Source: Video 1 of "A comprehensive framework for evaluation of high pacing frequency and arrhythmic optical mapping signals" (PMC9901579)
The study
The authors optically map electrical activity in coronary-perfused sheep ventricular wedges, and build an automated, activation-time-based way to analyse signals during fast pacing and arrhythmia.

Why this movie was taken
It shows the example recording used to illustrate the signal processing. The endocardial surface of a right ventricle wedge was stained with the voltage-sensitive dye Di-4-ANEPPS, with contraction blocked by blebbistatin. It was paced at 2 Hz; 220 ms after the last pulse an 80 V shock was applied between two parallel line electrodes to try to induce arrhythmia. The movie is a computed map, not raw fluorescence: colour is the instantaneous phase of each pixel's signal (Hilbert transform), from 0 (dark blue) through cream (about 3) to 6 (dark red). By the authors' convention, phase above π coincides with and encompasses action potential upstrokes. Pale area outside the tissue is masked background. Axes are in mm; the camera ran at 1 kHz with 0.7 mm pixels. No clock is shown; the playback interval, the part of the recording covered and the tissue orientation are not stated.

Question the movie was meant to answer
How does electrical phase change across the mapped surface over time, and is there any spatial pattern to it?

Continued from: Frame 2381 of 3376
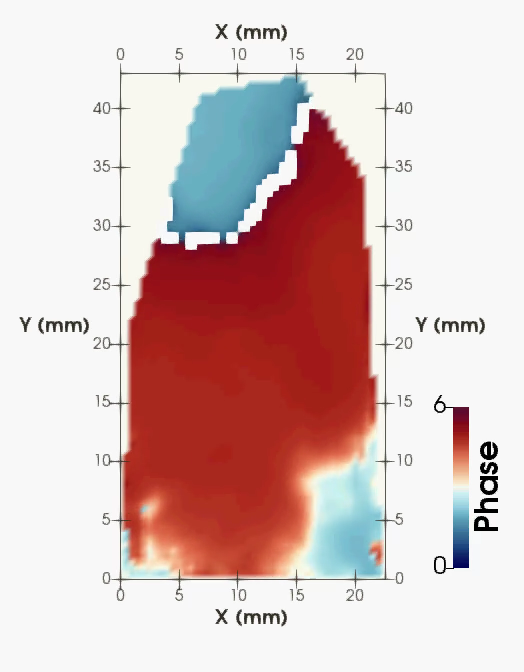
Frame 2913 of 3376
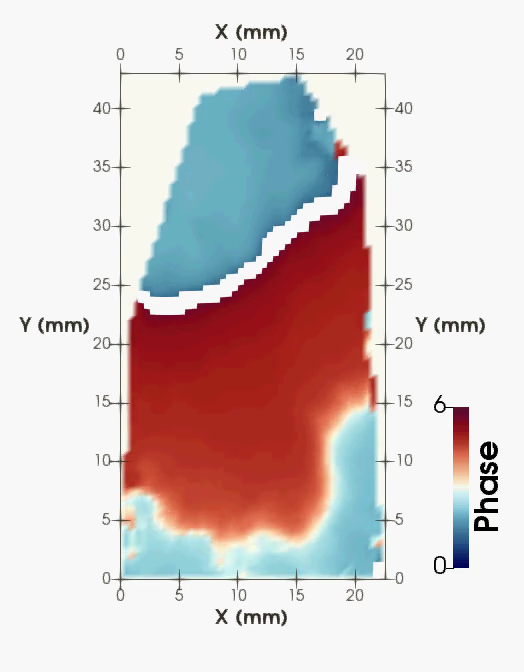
The arrhythmia is still running, and each wave now descends as one orderly sheet from the notched side of the narrow end. Excitation first appears there as a small closed ring a few millimetres inside the margin, then sweeps to the broad end. The ring favours a focus or breakthrough from a deep circuit over surface rotation.

At the tentative 2 ms per frame, the front averages a little under 0.3 m/s over about 36 mm, less than half the paced speed along the wedge, probably because sodium channels have incompletely recovered. It creeps still more slowly sideways into the corner opposite the notched edge, perhaps across the fibres. Activation fills roughly three quarters of the cycle, but no surface return path is visible. Recovery repeats the front's shape about 45 frames later, supporting late recovery through late firing, although phase processing may even out this delay.

The latest cycle lasts about 88 frames (roughly 175 ms), so the earlier short cycles did not mark lasting acceleration. More of the broad-end edge now recovers late, suggesting greater conduction delay.

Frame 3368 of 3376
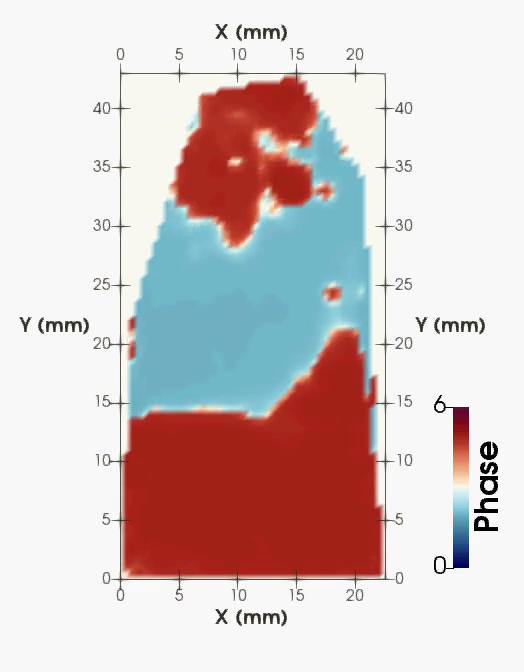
The arrhythmia has lasted to the end of the recording without stopping itself, and the narrow end on the notched side still leads each beat. Excitation appears there first, crosses the narrow end and heads for the broad end. Over the clearly mapped beats the driver runs slightly faster, firing about every 84 frames (roughly 170 ms at the tentative 2 ms per frame), while the front needs about 72–74 frames to reach the broad end, longer than before. Slower conduction at a shorter cycle fits sodium channels with less time to recover. No surface circuit closes, which still favours a focus or deep re-entry. A small island near the narrow end's opposite margin stays out of step with its neighbours for several beats, through local block or, at least as likely, weak signal.

Over the last 80 or so frames the map stops being reliable. In the late cycle most of the surface sits at almost exactly phase 2 or 5 with sharp steps between, and a border on the notched side stays fixed around 15 mm from the broad end for some 30 frames. The Hilbert transform distorts phase near a record's end, so these sharp borders, the apparent stall and the ragged narrow-end patches are probably computational rather than conduction block.

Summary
Sheep ventricular myocytes fire when sodium channels open, hold a calcium-supported plateau, repolarise through potassium currents and excite neighbours through gap junctions. Wrap fronts about 250 frames apart match 2 Hz pacing, so I infer roughly 2 ms per frame and 6.7 s overall.

Around frames 92, 344 and 596, paced waves entered beside the notched edge and crossed the wedge at about 0.6–0.7 m/s toward the narrow end, reaching it and the opposite margin last. Recovery followed broadly the same order (frames 449–498). Near frame 700, about 1.4 s, recovery broke into neighbouring regions on different courses, probably through the shock. A slower wave, about 0.25–0.3 m/s, ran into recovered tissue, and one flank nearly stalled (frames 715–771).

That broken wave then turned back on itself. From about frame 790 it circulated around a point in the broad end, at first every 94 frames and later about every 90 (roughly 180–190 ms), while the narrow end fired separately. The pivot drifted toward the margin opposite the notched edge and was lost around frame 1990. The narrow end alone then led each wave to the end. Partly recovered sodium channels probably explain the slow conduction.

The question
Yes, there is a spatial pattern, and the movie answers this clearly for the surface. During pacing, phase advances as a smooth gradient from the notched edge, mainly tracking time since local activation (frames 344–358, 596–617), and recovery broadly follows (449–477). The shock breaks this into patches with steep borders (708–771). Phase then rotates: excitation passes from the broad-end corner opposite the notched edge, up that margin, across mid-wedge, down the notched side and slowly back into the corner (790–1190). All phases meet at one pivot in nearly every frame, and early cells lie beside late ones along a line from it. Later waves come from the narrow end as a front or sheet (2041–2913), with little sign of rotation.

The mechanism is answered in part. Surface re-entry is visible for the first dozen or so cycles, though phase singularities at lines of block can be spurious (PMC13705599); I rely on the closed activation sequence as well. What drives the narrow end is not shown: focal firing, Purkinje fibres and deep re-entry remain possible. Edge pixels, the shock period and the record's ends, especially the last 80 frames, are least reliable.

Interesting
First, the narrow end fired among the last during pacing, but after the shock it became a second source and outlived the surface circuit. At first it ran slightly slower than the circuit (about 97 against 93 frames per cycle), so the two were not rigidly coupled. I am confident of the reversal, not of its cause. Simultaneous epicardial mapping, plunge electrodes or chemical ablation of the endocardium could test it.

Second, the pivot drifted from mid broad end (frame 1191) to the opposite margin (1765–1950) and vanished, yet the arrhythmia continued. Waves from a faster source can push rotating waves to a boundary in models (PMC7691998); here the two rates were nearly equal, so fibre structure or changing recovery may have moved it instead. Repeated inductions and activation maps of raw signals would show whether the drift follows fixed anatomy.

Third, the kymograph, sampled near the narrow end's margin opposite the notch, becomes irregular around frames 2880–3130, while stripes farther from the tip continue. This could be local conduction failure, but weak edge signal is at least as likely. Raw fluorescence, signal-to-noise maps and a contact electrode there would separate them.

